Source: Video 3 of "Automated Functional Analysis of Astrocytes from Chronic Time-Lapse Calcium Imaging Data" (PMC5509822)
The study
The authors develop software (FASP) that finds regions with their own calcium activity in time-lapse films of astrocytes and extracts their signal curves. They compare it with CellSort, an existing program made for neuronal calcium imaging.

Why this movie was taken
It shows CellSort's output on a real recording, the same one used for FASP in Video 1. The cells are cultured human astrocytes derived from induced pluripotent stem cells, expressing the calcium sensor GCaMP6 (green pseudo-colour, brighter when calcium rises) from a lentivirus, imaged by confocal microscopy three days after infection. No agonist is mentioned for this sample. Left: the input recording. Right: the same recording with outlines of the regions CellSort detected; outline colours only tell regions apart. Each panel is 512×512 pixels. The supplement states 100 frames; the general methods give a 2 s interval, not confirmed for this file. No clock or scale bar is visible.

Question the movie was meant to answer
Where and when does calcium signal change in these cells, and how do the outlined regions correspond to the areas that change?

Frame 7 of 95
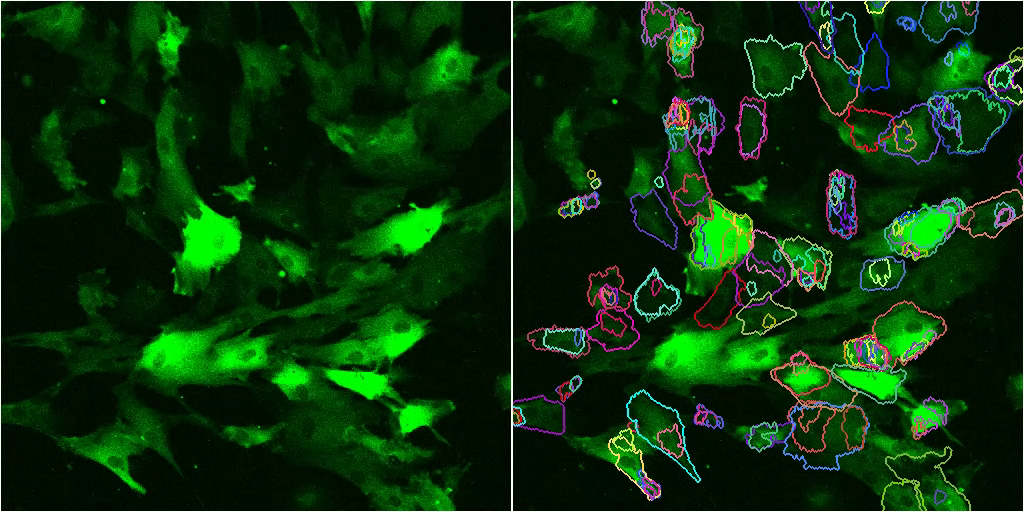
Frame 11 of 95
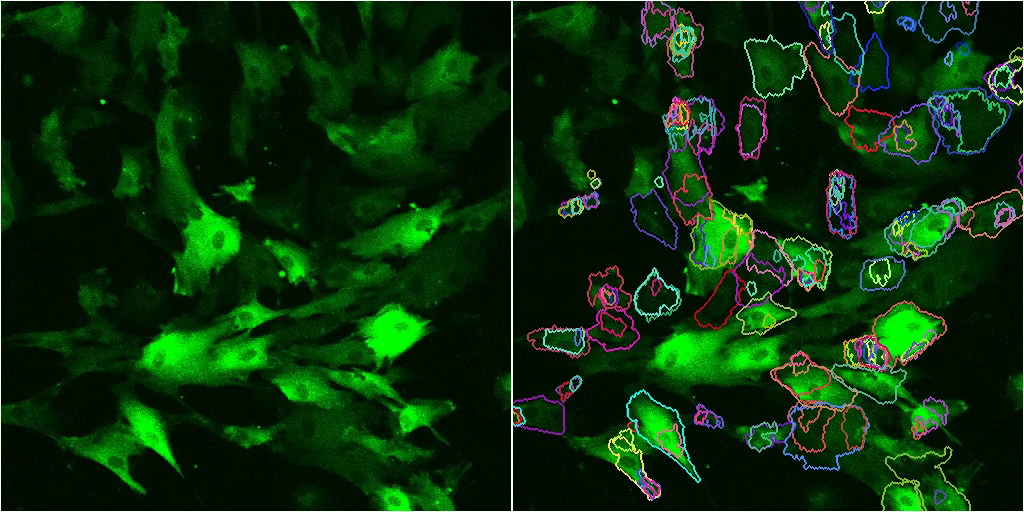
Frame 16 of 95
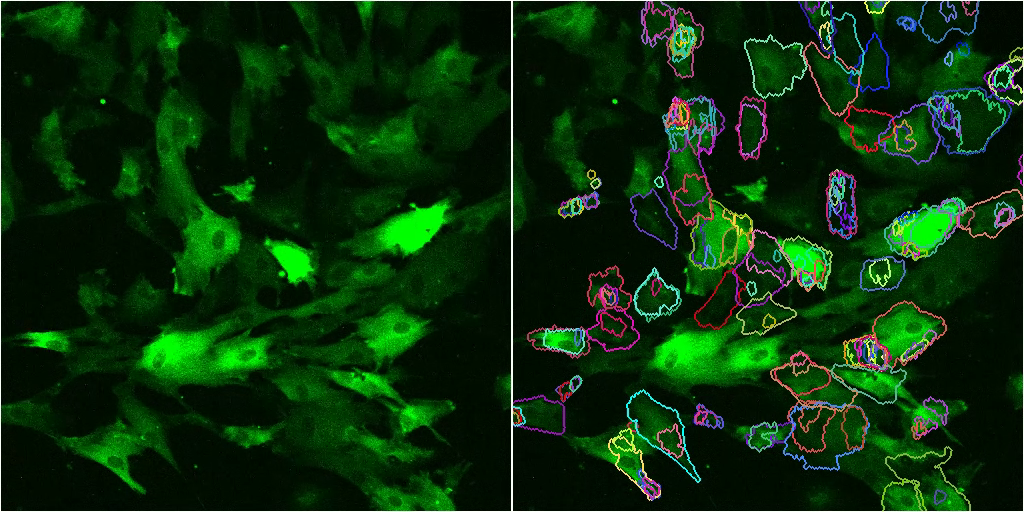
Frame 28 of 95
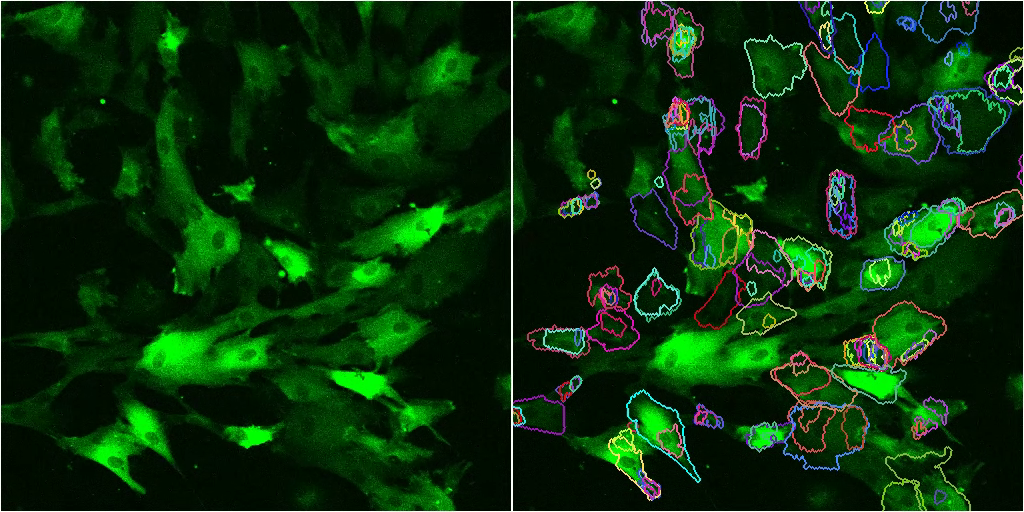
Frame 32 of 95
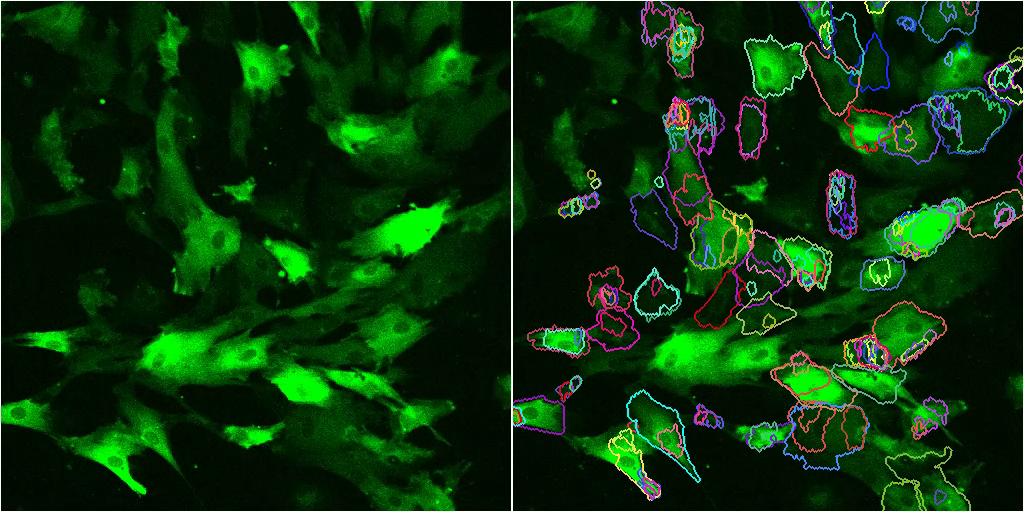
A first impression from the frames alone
Two neighbouring oscillators drift apart, then appear to hold near antiphase. Seen: the triangular cell ignites near 6, 17, 28, 39, 50, 61, 72, 83 and 94. The leftmost cell ignites near 7-8, 19, 30, 43, 55, 66, 77 and 88. The lag grows from about 2-3 frames to 5-6 and then stops growing, which is about half of the 11-frame cycle. Known: free-running oscillators with different periods keep drifting, whereas coupled ones can lock. Inference: a halt near half a cycle could be antiphase locking, through delayed excitation (slow IP3 or ATP transfer) or a refractory effect of one cell on the other. The notes considered weak coupling but not the half-cycle position of the plateau. Only four rounds of plateau exist, so a small period change in the leftmost cell explains it equally well.

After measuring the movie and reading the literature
Neighbouring astrocytes' calcium rhythms: lag steps, locking unproven
In one pair of neighbouring human astrocytes that flash with calcium every 22-25 seconds, the delay between them rises from about 2 to 5 frames and then stays near half a cycle for four rounds, too few to tell coupling from two separate clocks that happen to run at the same rate.

The tests that would decide the cause, a longer recording, perturbing one cell, and blocking junctions or ATP, cannot be run on this film. Everything below concerns one pair of cells, one recording and eight cycles.

Spontaneous spikes in cultured astrocytes have random intervals after a recovery time (PMC2917103), so each cell can run alone as a noisy clock. The first reader asked whether a triangular cell (T) and its left neighbour (L) instead come to hold each other at half a cycle.

SEEN. T fires nine times and L eight; Video 1, the same recording, gives the same onsets. Figure 6C agrees with 2 s per frame. The lag runs 1.9, 2.1, 2.2, 4.0, 5.0, 5.2, 5.1, 5.0 frames. The last four lie near half a cycle. This is a step rather than a steady drift: two slow L cycles produce most of it while T barely changes. The early stretch is only roughly flat; with whole-cell regions it rises at each cycle.

TESTED, WITH MIXED RESULTS. Late in the film both cells run at about 11.05 frames, so a flat lag must follow. If equal rates are granted, flatness is common: 9-31% of windows among four regular cells, and 16% of simulated endings. If they are not granted, it is rare. With L's measured spread, independent clocks give so flat an ending in 1.3-1.4% of runs, any such stretch in about 6%, and an ending both flat and near half a cycle in 0.2%. Shuffling gives 2.5% and 11%. Across all eight cells with mean rates equalised, 3.2% of windows qualify. Raw windows give 0 of 146, and only 3 of 146 match in period within 0.1 frame. The pair was picked after viewing many, so these numbers overstate the surprise by an unknown amount.

Signs of influence are absent, within limits. L lights up from the same upper-left part in 8 of 8 cycles, and its source shows no step at T's onset in 8 of 8. A slow signal could escape both checks. A large cell touching L fires during L's longest cycle, but its second event brings no delay: 1 of 2.

INFERRED. I favour independent clocks whose rates came to match (about 65%), over phase-dependent coupling (about 18%) and a third cell (about 12%). The lag course is real; its cause is untested. The paper does not plot this pair in the text and figures examined, and the three rat movies opened give no replicate.

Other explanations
(a) Antiphase locking or other phase-dependent T-L influence, about 18%. FOR: the low probabilities above; 4 of 4 late lags near half a cycle; late period match; interval correlation 0.64 (only 3 intervals; 0.27 over all 7). A sigmoid lag is also what escape from one phase and capture at another would give, so the step does not refute it. AGAINST: no response at T's onset in L's source; fixed ignition site (a slow or diffuse signal would escape both checks); lags near 0.16-0.20 cycle moved little for two cycles.
(b) A third cell slowed L, about 12%. FOR: the large cell touching L's lower edge fires inside L's longest interval. AGAINST: 1 of 2. Its second event, at 5.65 versus 4.6 frames after L's onset, falls in an ordinary 11.18-frame interval; the next slow interval (12.05) has no event.
(c) Technical, under 5%: checks speak against it.

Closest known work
Nearest: PMC2917103 (passages opened): spontaneous spikes in single cultured astrocytes, random intervals, recovery about 20 s, more regular when fast. Same: cell type and timescale. Differs: no pair phase in passages read. What is left as new: only the description of one pair's lag course.
PMC5226819 (passages opened): gap-junction model with phase waves and synchronised oscillations. Differs: model; no antiphase in passages read.
PMC3919711 (passages opened): weakly coupled short-duty-cycle oscillators can hold antiphase. Differs: electrically coupled neuron models.
PMC9364045 (passages opened): astrocyte oscillations near 0.033 Hz, disturbed by nearby cell death.
PMC8037646 (abstract opening only): non-synchronised astrocyte oscillations.
Nine searches showed no report of antiphase locking in an astrocyte pair; limited to openly licensed titles and abstracts.

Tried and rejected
Frame loss: not supported. Gradual relaxation to antiphase: poor fit. My earlier reading that remote controls make the plateau unremarkable was too strong: it rested on the regular subset with rates equalised; the other controls are now listed. Two flat stretches as proof that half a cycle is not special: weakened, since the first depends on the ROI. The very stable pair near (431,218) and (392,236) was set aside as probably one cell crossed by an internal wave (inference). Coarse block scan split cells, so not used for statistics; it includes coarse T-L range 0.71 and similar values for some remote pairs. Some 'remote' pairs in checks are nearby (one about 70 px). A check failed on a missing module.

